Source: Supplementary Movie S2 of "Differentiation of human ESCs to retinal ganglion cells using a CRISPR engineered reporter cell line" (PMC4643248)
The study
The authors put a membrane-targeted mCherry reporter into the BRN3B (POU4F2) gene of H7 human embryonic stem cells (line A81-H7), so that cells switching on this retinal ganglion cell marker become fluorescent. They differentiate the line in adherent culture, purify mCherry-positive cells by flow sorting and characterise them.

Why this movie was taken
It is part of the basic description of the sorted cells in culture. Cultures were differentiated for 40 days, then dissociated and sorted; filming is described as one day after sorting. The methods say sorted cells were plated on Matrigel-coated plates in N2B27 medium with forskolin and CNTF. Single panel, phase contrast, greyscale: no fluorescent marker is shown, so mCherry cannot be seen here. 20x objective, EVOS imaging system, live chamber at 37 °C and 5% CO2. One image every 30 min for 39 h (78 frames). No scale bar or clock is visible in the frames supplied.

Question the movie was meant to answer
How do the sorted cells and their processes (neurites) behave over time, starting about one day after sorting?

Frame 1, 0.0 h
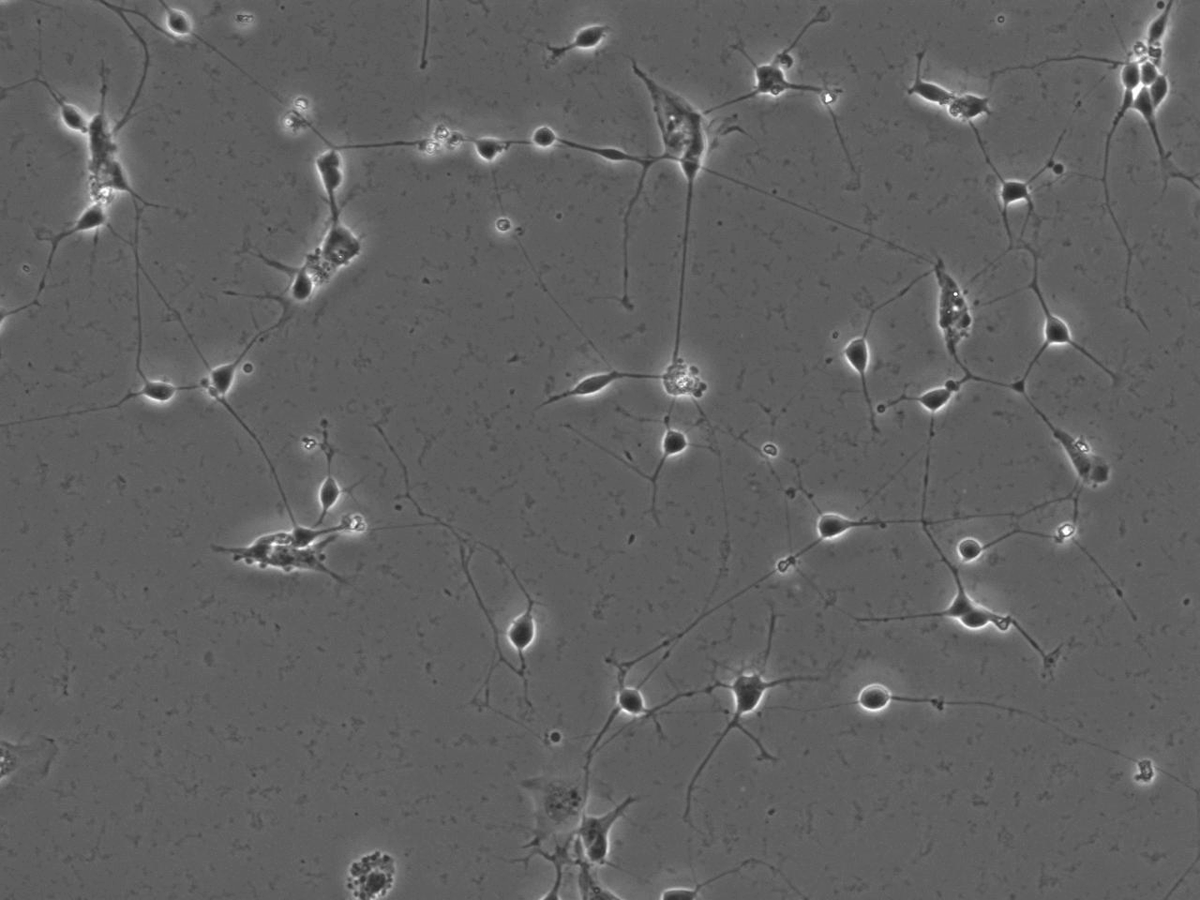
These are human neurons derived from embryonic stem cells, sorted for BRN3B reporter expression and therefore enriched for retinal ganglion cell-like cells, the type whose axons form the optic nerve. Dissociation and sorting normally shear off most processes, so each cell must regrow them. Actin-driven growth cones grip the matrix, probably through integrins binding laminin in Matrigel, while microtubules extend behind and stabilise the shaft. Forskolin raises cAMP and CNTF signals through JAK/STAT3, and both are known to support ganglion cell survival and axon growth. The movie asks how stable the resulting processes are, and whether the cell bodies stay put.

About a day after sorting, regrowth is already well advanced. Most cells have small, compact somata with one to several thin neurites, many several soma lengths long, some branched or ending in splayed tips that are probably growth cones. Neurites reach neighbouring somata and processes, joining cells into a sparse network; several run straight between cells, suggesting tension. Phase contrast cannot show whether these contacts are synapses, or which neurites are axons. A few larger, granular cells may be stressed neurons or non-neuronal cells, and the bright, fragmented clusters are probably remains of cells that died after sorting.

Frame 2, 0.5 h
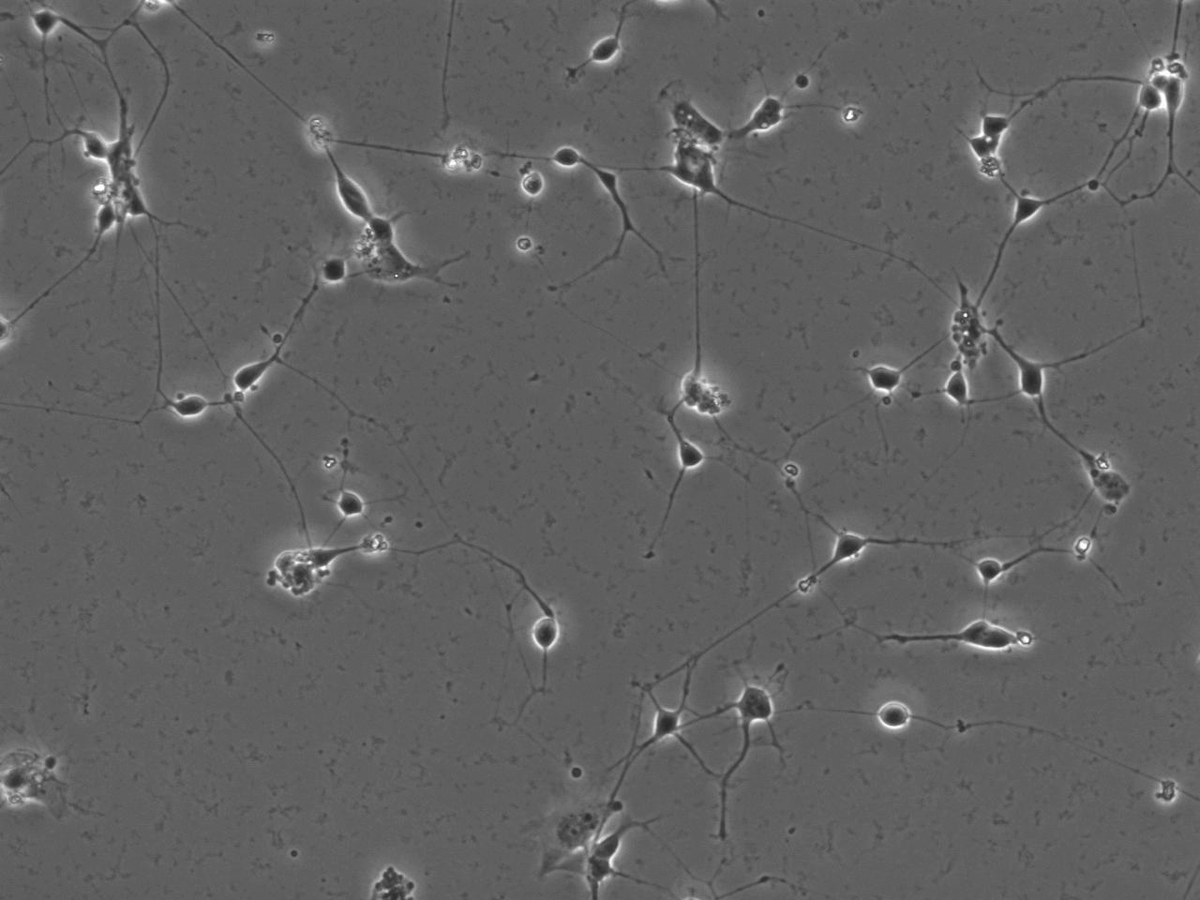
The network is being remodelled quickly: within this one interval, neurites are lost or re-branched and cell bodies move, while other links hold. Once the shift of the whole field is discounted, one multipolar neuron beside a granular cell has moved by one to two soma lengths. Such movement probably combines actomyosin contraction with microtubule-based pulling of the nucleus along a process. In the upper chain, one soma has slid toward its descending neurite, which now ends in two long branches, whereas its neighbour has rounded up and left the line, suggesting lost adhesion. The spindle-shaped neuron beside the central debris has gone from its place; detachment or rapid migration could explain this.

Not every connection is so labile: the long neurites of the round bipolar cell and the straight link to the central debris persist. A flattened, spiky cell mass has collapsed into bright, blebbed material, probably through cell death. Debris is therefore still forming, not only left over from sorting.

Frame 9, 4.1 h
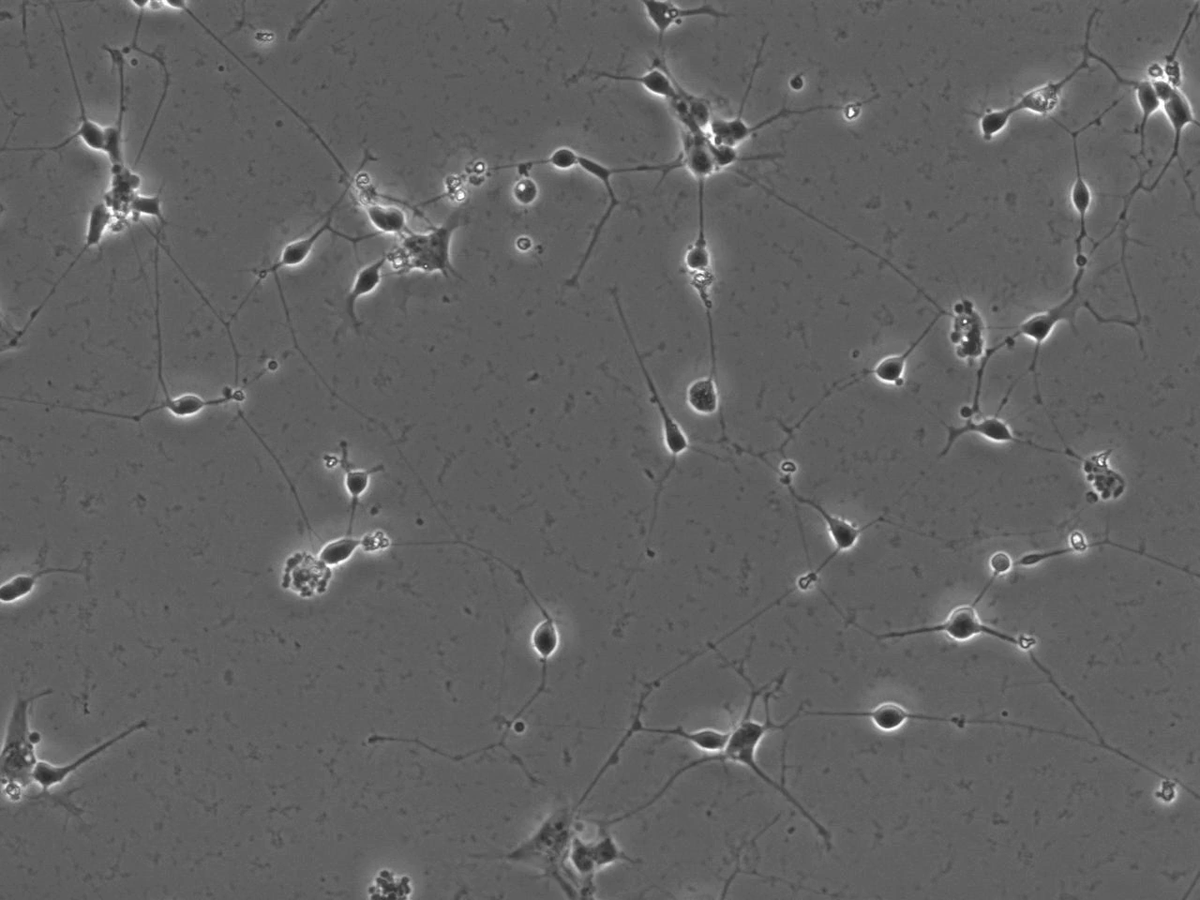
The neurons are travelling along their own network, in bursts rather than steadily. A neuron from the left-hand pair stays near its neighbour for about 1.5 h, then moves roughly five soma lengths up the line toward the granular group; the neighbour holds its place. This stop-and-go pattern resembles the nucleokinesis of migrating neurons. The central cluster was not simply debris, as noted before: a soma emerges from it and, in the last half hour, slides about three soma lengths up the taut neurite, carrying fragments with it and leaving a rounded, granular cell behind. Active pulling or release of stored tension could explain so fast a shift.

Growth and pruning run in parallel. The neuron below that cluster lost its link early and now holds a long, free process; its forked neighbour swung a branch over to the upper group, kept it, and regrew the other. Somata are gathering in that group, probably through cell–cell adhesion, while the round bipolar neuron hardly moves.

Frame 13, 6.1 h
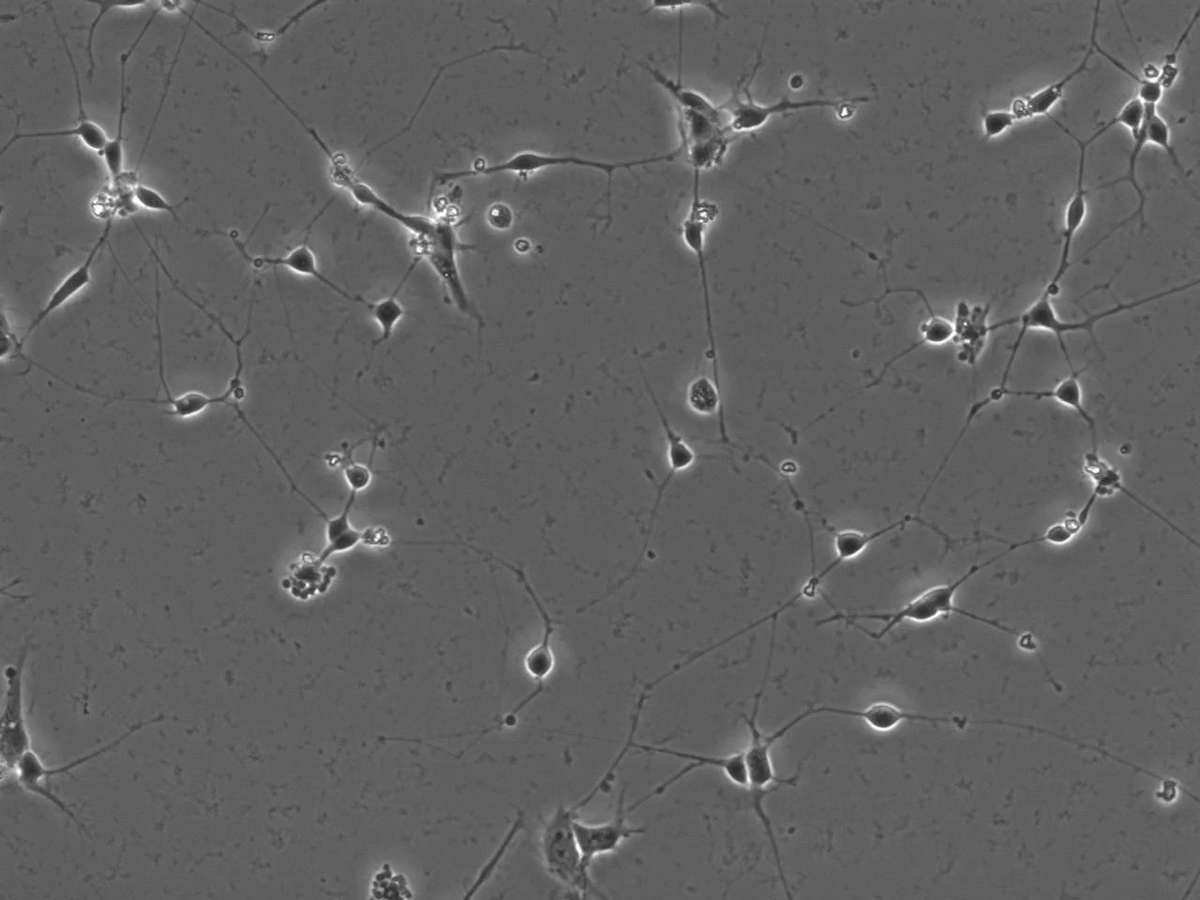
The neurites are testing partners and keeping only some. The forked neuron's lower branch touches the soma on the taut neurite by 4.6 h, swings to the free process of the neuron below by 5.1 h, then withdraws to a frayed stub. The branch to the upper group survives, and the cell straightens along that line, consistent with pulling against an anchored end. Elsewhere, the multipolar pair reaches the node above it within half an hour and keeps that link, while the long neurite from the upper group to the debris-bearing cluster breaks down. Adhesion strength and tension could decide which contacts last; synapse formation cannot be inferred.

Somata keep moving both ways: one joins that debris cluster, while one leaves the left-hand cluster along its process, fastest in the last half hour. The soma that shot up the taut neurite has nearly stalled. The flat granular cell rounds partly, then spreads a broad leading edge and elongates, so it is alive and motile, perhaps non-neuronal.

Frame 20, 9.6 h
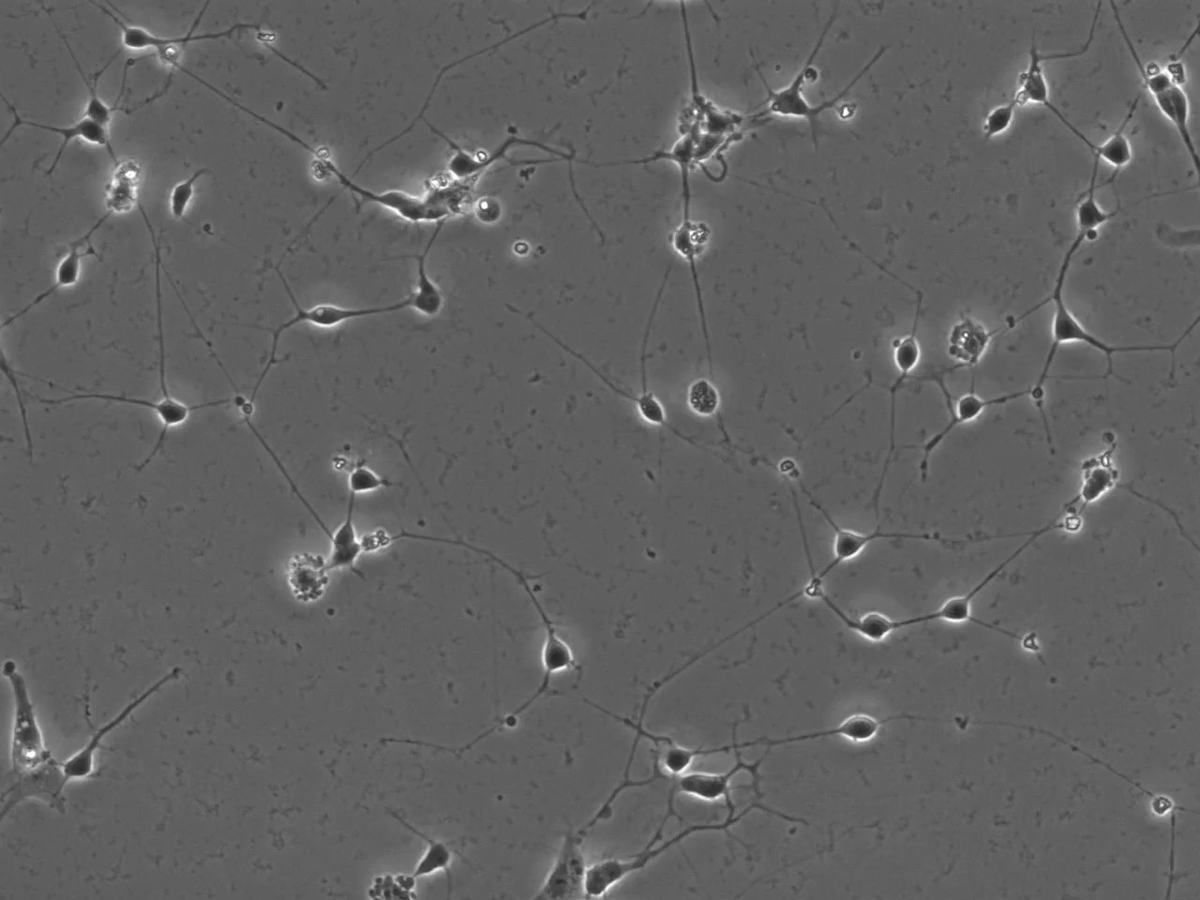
The neurons are rewiring as their somata move, so the network changes through cell travel as well as neurite growth. In the left-hand pair, the partners separate briefly at about 7.1 h, then rejoin. One also grows a process to the small neurite node below by about 8.1 h and keeps both links, ending stretched between two anchors. Opposing traction at these contacts could explain its bipolar shape.

Movement again comes in bursts: below the right-hand chain, one neuron slides several soma lengths sideways within about an hour, then nearly stops. Its later contact with a lower neuron is visible at 9.1 h but lost by 9.6 h, when another neuron's process reaches that same cell. The large spindle cell there resolves into two somata by 7.1 h, which draw apart but stay linked. Two lobes were already visible within it at 1.5 and 5.1 h, so overlapping cells are separating; nothing suggests division.

Contact is also being lost: a soma leaves the left debris cluster and ends isolated, with a short process. The taut neurite persists, but the round bipolar neuron, fixed in place until 8.6 h, has slid about one soma length toward its lower partner by 9.6 h.

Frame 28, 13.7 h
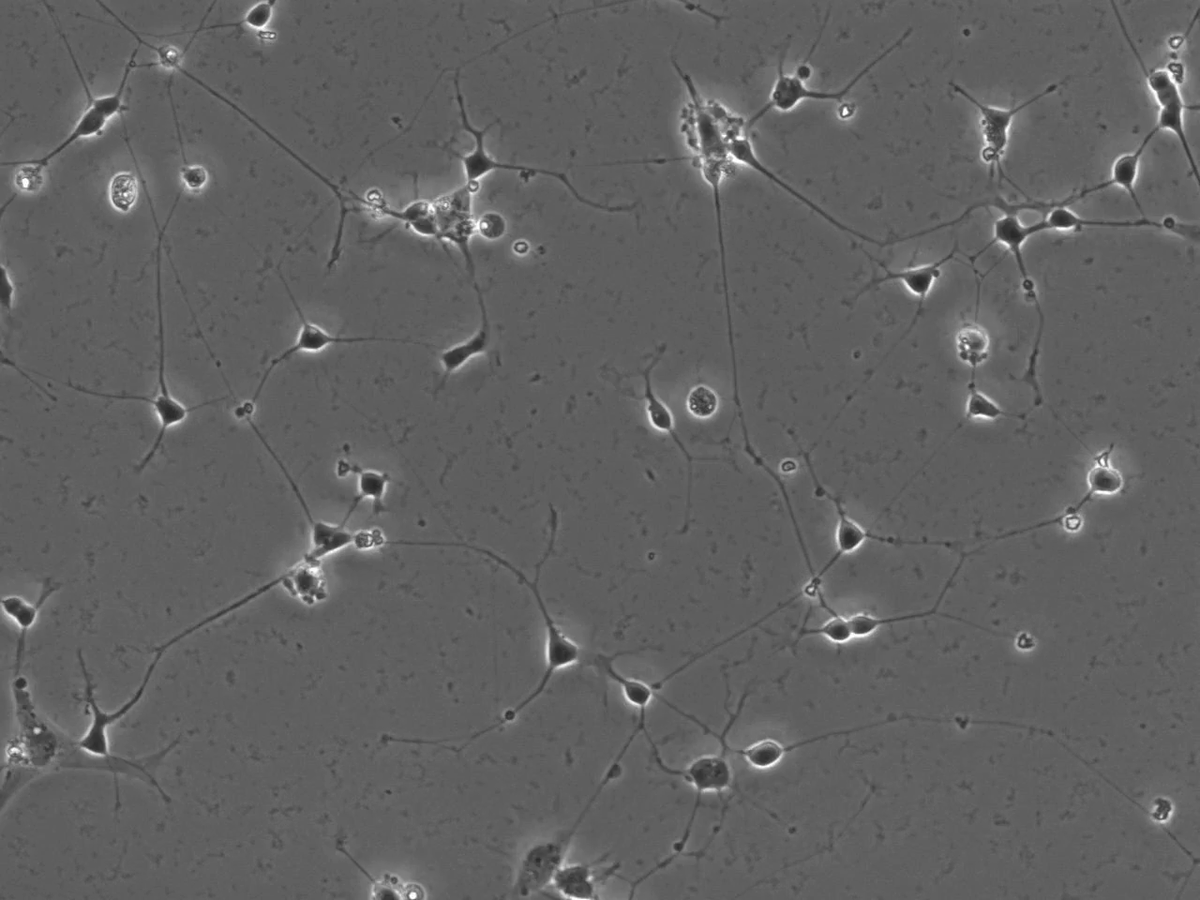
The neurons are pulling their network into a new shape, and cells that had seemed anchored now move. The round bipolar neuron, already creeping toward its lower partner, nearly stops at 10.6–11.1 h, then slides about two and a half soma lengths further by 12.2 h, trailing its long neurite. Its earlier stability was therefore a pause, not a fixed state. The soma on the taut neurite likewise resumes its climb and rejoins the debris-bearing cluster by 11.1 h, and a long new process then links that cluster to the right-hand chain.

In the lower chain, one soma reaches its neighbour by 11.6 h, and the pair stays together. Their trailing neurite ends in a Y-shaped junction with a neighbouring one, probably through lateral adhesion ("zippering"), which axon tension opposes in mouse olfactory cultures (PMC5478281).

Gain and loss continue: the neuron beside the non-neuronal-looking cell becomes linked to the left debris cluster by 13.2 h, whereas the spindle neuron's long neurite collapses in the last half hour, as another process extends from its opposite side.

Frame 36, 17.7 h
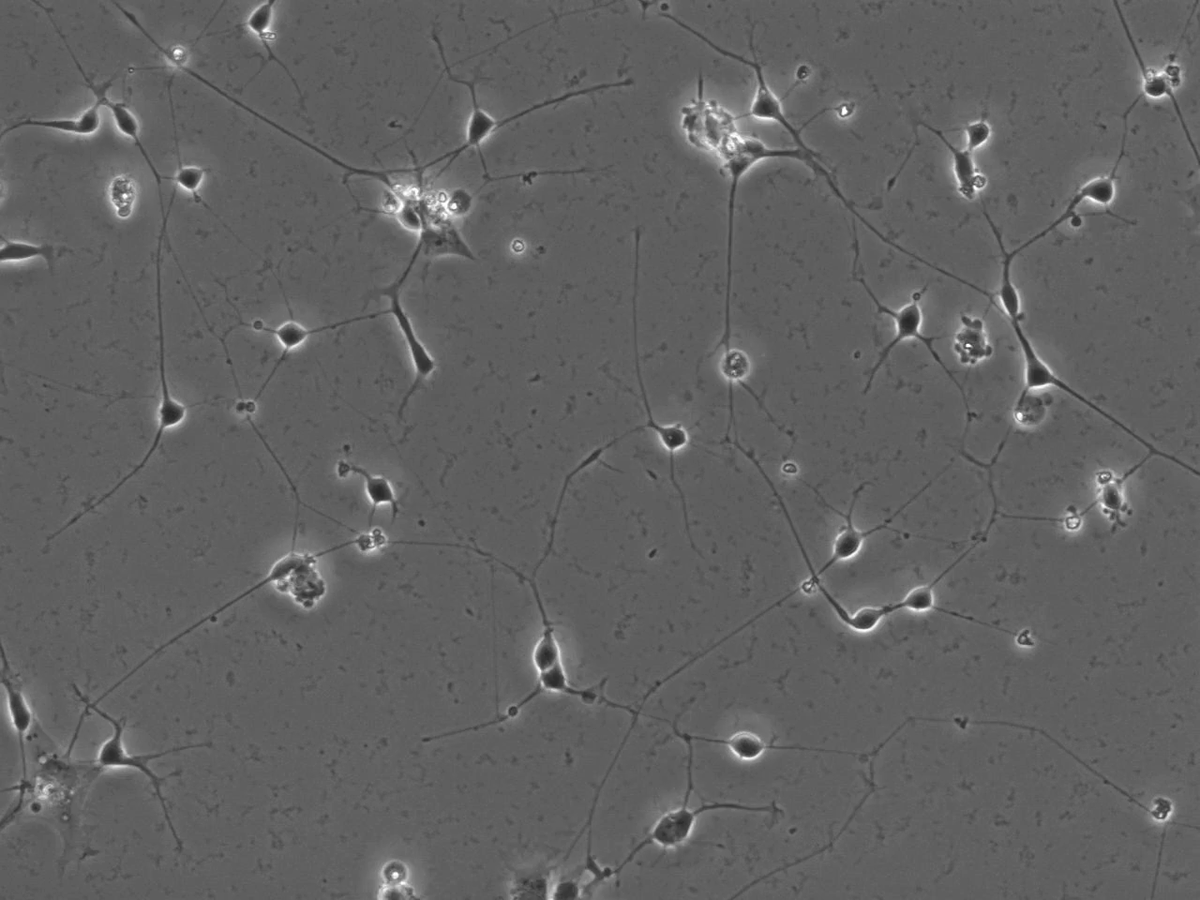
The neurons on the right are pulling the long link from the upper debris-bearing cluster into a nearly straight cable, with two somata strung along it. This alignment is clear by 16.2 h; in the last half hour the chain shifts sideways by about two soma widths. So quick a displacement suggests sudden rebalancing of tension, perhaps after a contact gave way.

An established link fails. The neurite bridge between the two debris clusters, slack at 14.2 h, is drawn tight by 15.7–16.2 h as the upper neuron at the left cluster moves away from the debris. The half running from the upper debris cluster stays straight until 16.7 h and is gone by 17.2 h, suggesting detachment and fast retraction. The central spindle neuron redirects its growth: its leftward process is withdrawn after 16.2 h, while an upward one is long by 17.2 h and still lengthening. By 17.7 h it also meets the extending branch of a second forked neuron, below it, whose lower neighbour has slid up until the somata touch.

One neuron beneath the right-hand chain elongates by 15.7 h, then rounds up and turns granular, probably dying. A round granular cell, still until 17.2 h, ends on the taut neurite; being pulled there seems likelier than crawling.

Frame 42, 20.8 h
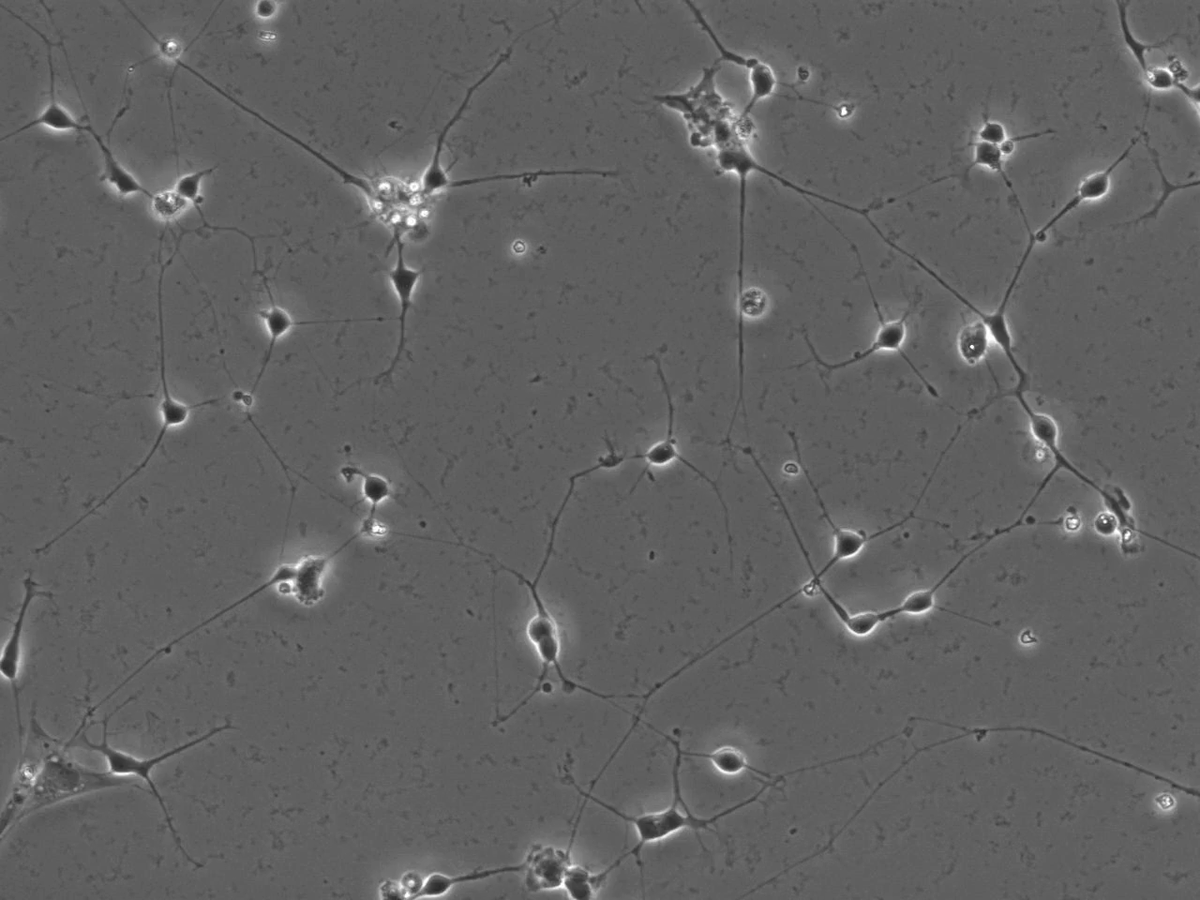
The neurons are drawing neighbours and dead material into shared nodes, with tension holding the network together. In the upper left pair, one partner reaches a granular clump by 18.2 h; the clump then shifts and ends wedged between that neuron and a neighbouring soma, so it is probably being dragged by adhesion. The upper neuron at the left debris cluster slides in gradually, keeping two long processes, while the spindle neuron below shuttles back and forth. Its splayed tip at 18.2 h is gone by 18.7 h, then a long process regrows, suggesting alternating traction and release.

The right-hand chain bows outward by 19.2 h, its lower soma displaced by about three soma lengths, while its cable to the upper debris cluster thins to a fine strand but stays attached. The chain returns by 20.3 h and the cable is thick again by 20.8 h, consistent with opposing pulls on a link that yields without breaking. The central spindle neuron withdraws its tall process and regains the forked neuron's branch by 20.3 h. A top-edge neuron rounds up and loses its processes by 19.2 h. The round bipolar neuron's long neurites persist.

